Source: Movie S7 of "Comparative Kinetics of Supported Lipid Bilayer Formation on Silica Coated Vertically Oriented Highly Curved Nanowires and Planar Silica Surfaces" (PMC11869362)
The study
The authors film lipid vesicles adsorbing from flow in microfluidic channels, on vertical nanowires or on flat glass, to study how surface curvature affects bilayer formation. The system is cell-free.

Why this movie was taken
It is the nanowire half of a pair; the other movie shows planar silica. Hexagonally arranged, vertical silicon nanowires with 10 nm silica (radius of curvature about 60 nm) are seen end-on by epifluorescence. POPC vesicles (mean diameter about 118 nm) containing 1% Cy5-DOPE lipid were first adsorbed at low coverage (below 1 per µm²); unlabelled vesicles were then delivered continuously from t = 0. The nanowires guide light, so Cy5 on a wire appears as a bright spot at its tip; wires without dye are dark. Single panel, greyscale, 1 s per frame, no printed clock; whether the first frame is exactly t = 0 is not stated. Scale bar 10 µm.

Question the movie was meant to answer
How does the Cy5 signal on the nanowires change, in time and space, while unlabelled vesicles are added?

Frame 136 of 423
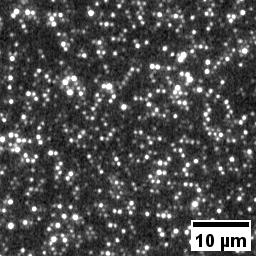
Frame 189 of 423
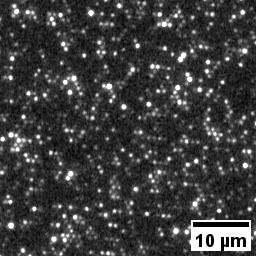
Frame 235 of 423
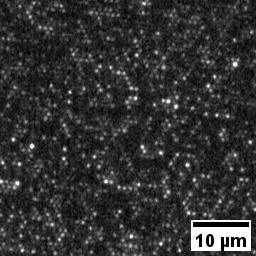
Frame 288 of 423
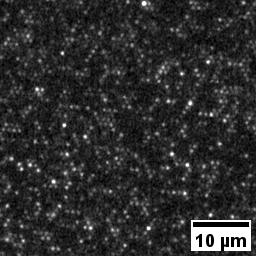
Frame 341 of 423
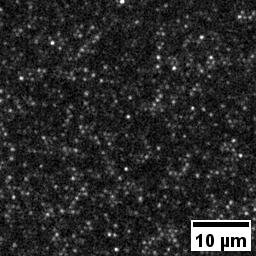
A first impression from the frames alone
Membrane connection crosses the nanowire array as a one-way boundary, faster than lipid can diffuse. Frames: the fixed pattern of loaded wires is intact at 218 and gone by 230. The notes time the break-up from right to left at about 6 µm/s, with the summed wire signal nearly unchanged. Knowledge: diffusion at about 0.5 µm²/s, or even at flat-bilayer rates, cannot carry dye 45 µm in 8 s. Inference: the boundary marks vesicle rupture or patch linking. Either rupture at a membrane edge triggers the next wire's vesicles, or a coverage gradient set by flow reaches threshold one side first. The notes report that the planar movie disperses from several places without one direction, so the array may favour few nucleation sites plus propagation.

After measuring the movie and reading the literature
Bilayer front sweeps one way across nanowires
About 220 s after plain vesicles are added, a boundary crosses the one nanowire field of this movie from right to left at about 5 µm/s and turns fixed dye spots into flickering mobile dye; this is the membrane-formation front that the paper itself draws on this movie.

No movie stops or reverses the flow, so whether the front drives itself is untested. What is seen is firm. When unlabelled vesicles are flowed over nanowires carrying a few dye-labelled ones, the general pattern of dyed wires holds for more than three minutes while it bleaches. Then, between frames 219 and 230, it breaks up from right to left and is replaced by faint, flickering spots. Of 384 bright wires, 294 show a clear step, and 281 of those fall in frames 216-233. Their times run from frame 221 on the right to 229 on the left, giving 5.4 µm/s (95% 4.9-6.0) in this one event. A tile-correlation map gives 5.65 µm/s. The front is not perfectly clean: small spots switch early, pockets switch late, and one cluster lights up about 6 s ahead of it.

The notes' claim that the summed wire signal is nearly unchanged needs narrowing. The raw field mean stays on the bleaching trend, but light at wire scale ends 19% below it, in line with the drop the paper plots in Figure 3c. Wires that were bright lose about nine tenths of their signal, while the average wire-like site gains, so dye is spread out, with some loss of visible light.

The other nanowire movie, S3, shows a similar front at about 5.2 µm/s running left to right, making 2 of 2 nanowire events. The one planar movie opened, S8, shows several patches growing at roughly 1.2-1.4 µm/s and no sweep.

The ordinary reading is favoured: vesicles near critical coverage rupture and merge at the edge of an advancing bilayer. Diffusion with the paper's D of about 1.2 µm²/s cannot carry dye across the field. A flow-made coverage gradient is not excluded; by my arithmetic about 4% across 45 µm would imitate the speed. Equal speeds despite a twofold difference in onset, and opposite directions, lean against it weakly. The idea that arrays favour few nucleation sites is not supported, because Figures 2b and S4b show a one-way planar boundary too.

The paper reports this. Figure 3a draws the boundary on this very movie with leftward arrows, and the text gives the direction, planar patches, speeds of 4.6 and 1.4 µm/s, and a mechanism. Wave-like rupture on flat glass was described in PMC8280725. What remains new is a per-wire speed for S7 and a caution about supply timing.

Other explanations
1) A vesicle-coverage gradient set by flow reaches threshold on one side first (about 15% as main cause; it may well choose the starting side). For: a supply difference of about 4% across 45 µm would mimic 5.4 µm/s at a 220 s onset (my arithmetic), plausible by depletion near the upstream edge; vesicles flowed at 8 µl/min during imaging; initial labelled spots were slightly denser on the right (98, 110, 109, 129 per quarter), with uneven light. Against: S7 and S3 run in opposite image directions (2 movies; weak, because flow direction relative to the image is not stated; Figure 1 shows only a schematic); speeds match despite a twofold onset difference. Untested: flow stop or reversal. 2) Dye carried by diffusion alone: excluded by speed (arithmetic from the paper's D). 3) Drift, focus, bleaching or a splice: about 1%; none gives a steadily moving boundary, and there is no drift before it, repeated frame or jump in field mean. 4) 'The array favours few nucleation sites': not supported. One nanowire field each in two movies; Figure 2b shows a single planar boundary in a similar field. S8 has about five early centres in the interior, which together convert the field in much the same time (10-90% frames 153-158 against 222-229 in S7).

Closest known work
PMC11869362 (source, opened): same movie, front, direction, mechanism and speed class. PMC8280725 (opened): on flat glass, POPC vesicles rupture at critical coverage 'in a wave-like manner' with labelled lipids diffusing into the bilayer; same phenomenon with tracer vesicles, but no nanowires and no front speed in the passages read. PMC2680641 (not opened): POPC rupture pathway on silica, seen only as a search result. Seven searches showed no other nanowire-array front. Left as new: only a per-wire arrival map and speed for this movie.

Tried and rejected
First-threshold tile map: noisy; replaced by change-point fits. My first statement that the summed signal stays on the bleaching trend was too broad: true for the raw field mean only, since wire-scale light falls 19% below trend. Registration across the front failed because the spot pattern is lost; lattice cross-correlation recovered an artificial 2 px shift but gave no usable before/after value. Search for regions switching more than 2.5 frames early in S7: none above about 8 µm², although a smoothed-minimum search with no size cut finds small early spots; that search also returns flat edge ties in S8, ignored. One plane fit to planar S8: R2 0.16, no sweep. S3 speed of 5.18 µm/s used a 57 px scale bar; the measured bar is 56 px, so 5.27. The second half of the a check script stopped on an error and was redone.

